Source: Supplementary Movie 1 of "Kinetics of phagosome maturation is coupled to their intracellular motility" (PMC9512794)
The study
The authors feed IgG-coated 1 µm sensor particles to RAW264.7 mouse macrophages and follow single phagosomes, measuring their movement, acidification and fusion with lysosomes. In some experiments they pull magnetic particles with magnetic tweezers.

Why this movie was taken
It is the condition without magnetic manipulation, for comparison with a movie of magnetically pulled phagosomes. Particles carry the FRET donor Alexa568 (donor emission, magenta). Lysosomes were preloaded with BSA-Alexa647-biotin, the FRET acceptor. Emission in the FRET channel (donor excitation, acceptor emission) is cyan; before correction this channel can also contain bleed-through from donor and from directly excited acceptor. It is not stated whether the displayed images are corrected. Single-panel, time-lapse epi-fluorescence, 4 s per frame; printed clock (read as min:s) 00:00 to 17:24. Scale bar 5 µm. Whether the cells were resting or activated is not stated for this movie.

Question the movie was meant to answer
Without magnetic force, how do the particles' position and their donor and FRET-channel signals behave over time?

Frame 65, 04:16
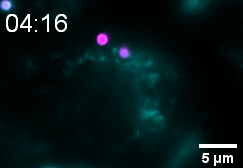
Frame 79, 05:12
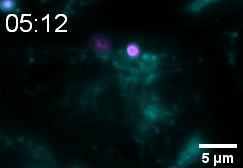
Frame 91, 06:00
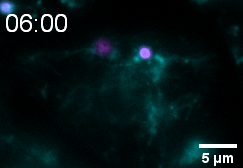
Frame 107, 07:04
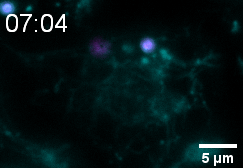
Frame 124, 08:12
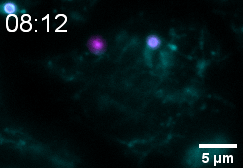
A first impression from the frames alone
The outer particle probably sits above lysosome-containing cytoplasm, not outside the cell. Seen: after the focal step at 05:08 the outer particle is a wide blurred donor disc. In the same frames a sharp thin lysosomal strand runs along the edge up to it, and puncta appear at its inner flank (05:28-06:24). The phagosome is sharp in that plane. Follows: the cell has lysosome-bearing cytoplasm at the particle's lateral position but at another height. Inference: the particle is on the dorsal surface, in an open or stalled cup, or in a dorsal phagosome that does not fuse. The notes leave uptake open and do not use this geometry. It would explain why lateral lysosome contact gives no acceptor: apparent contacts may be separated in height by membrane and cortex.

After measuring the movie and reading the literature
Unfused bead probably overlaps lysosome-filled cell edge
When the microscope's focus moved, thin lysosome tubules stayed sharp at the flanks of one blurred bead, and in a few frames seemed to cross it, so the bead probably lies over or under the cell's edge, but later it and nearby lysosomes are sharp together without any sign of fusion, so a height gap alone is unlikely to explain that.

This concerns one bead in one cell. No z-stack, membrane marker or exposure test exists for it, and the direction of the focus shift is unknown, so its height sign and its uptake state are untested.

The outer bead starts outside the cell. By about five minutes the lysosome-rich cell edge has reached its flank. Between frames 77 and 79 the focus shifts. The bead becomes a broad dim disc, while the inner phagosome stays compact and a thin lysosomal strand and puncta are sharp at the flanks of the disc. The reader's description is right.

Whether cytoplasm truly overlaps the bead is less sure. By eye a cyan line crosses the disc in frames 83-86 without a donor counterpart. A strict line test passes in 5 of 29 frames, against 0 of 29 in neighbouring haze and 0 of 5 blurred beads in Movie 2. It drops to 1 and then 0 of 29 when more donor bleed-through is subtracted than the isolated bead justifies. Averaged core cyan shows no excess. Overlap is therefore probable, not shown. That the bead is above is inferred: at the step, fine structure in the nuclear void rises about fourfold and lysosomal structure spreads, which suggests a plane near the coverslip.

The explanatory half fares worse. If height kept the lysosomes away, they should not share the bead's focus for long without effect. In frames 196-262 a separate cyan maximum lies 0.86-1.4 um from the in-focus bead in 46 of 67 frames, against 0 of 20 for the isolated bead. Yet the bead's FRET-channel to donor ratio stays at 0.20-0.25, while the inner phagosome in the same cell rises from 0.24 to about 1.0. Depth of field still allows a small gap, nearness is not contact, and in frames 33-195 such neighbours are rare. The simpler reading is that the bead's compartment has received little lysosomal content: still outside, in an unsealed cup, or sealed and not yet fusing. The movie cannot choose.

Movie 2 shows blurred beads with a sharp tubule or punctum at the flank in two episodes, with no crossing.

The paper does not describe this bead in the passages read or Figs 1-5. It already warns that 2D projection misplaces phagosomes, using this for 6 of 40 weakly fusing ones. Dorsal Fc-receptor cups and lysosomes approaching without fusing are known. What remains new is a geometric note on one bead.

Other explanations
1. Bead beside the cell edge, cytoplasm reaching only its flank, 0.25. For: line test weak, strongest cyan at the disc margin, bead came from outside. Against: crossing line in frames 83-86 by eye, nulls empty. 2. Cyan inside the disc is donor bleed-through, 0.15. For: line test fades with stronger subtraction. Against: isolated-bead slope is about 0.18, the donor image has no such line, core structure remains in 16 of 29 frames at 0.30. 3. Bead below the sharp plane, 0.3. For: focus direction unknown. Against: void fills and tubules spread. Rivals 1-3 are not exclusive. For the flat ratio: 4. Bead still outside or in an unsealed cup, about 0.5; flat to the end, but no exposure test. 5. Sealed phagosome not yet fusing, about 0.35; zero-rate phagosomes are plotted (Figs 2e, 3d), but nothing shows sealing. 6. Bead unable to report FRET, about 0.1; untestable here.

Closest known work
Nearest: PMC9512794 (opened, passages and Figs 1-5): the same idea that 2D projection hides height, used for weak fusion near the nucleus. Left as new: only one peripheral bead whose height offset can be seen through a focus change. PMC7744523 (opened, passages): lysosomes come close to phagosomes but fail to fuse, with F-actin around the phagosome; different cells (HL60, Syk knockout) and complement uptake of internalized particles. PMC7948798 (opened, passages): 3D imaging of Fc-receptor cups starting as dorsal thickenings on lamellipodial extensions, and stalled sinking uptake; no lysosome label in the passages read. PMC10356898 (opened, passages): late endosomes and lysosomes sent to forming cups in RPE1 cells; different cell and particle. PMC13142426 (listed by search, not opened): lattice light-sheet of IgG-bead cups in RAW264.7.

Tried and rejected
Went against the reading: strict crossing-line test 5, 1 and 0 of 29 frames at rising donor subtraction; averaged core cyan no brighter than surroundings in frames 79-98; same-focus neighbours 0 of 44 frames in 33-76, 2 of 40 in 136-175, 1 of 20 in 176-195 and only 7 of 23 in 240-262. The first proximity count (58 of 67) took any bright pixel near the bead and is replaced by the stricter 46 of 67. Puncta width near the bead in frames 79-195 is larger than elsewhere (2.9-3.4 against 2.3-2.5 px), so close contact is best documented in frames 196-262. Steepest cyan drop as a cell-edge measure gave 11-14 px everywhere, including the isolated bead, and was dropped. Global sharpness was dominated by the clock and scale bar. Clipped donor pixels were left out of the ratios.

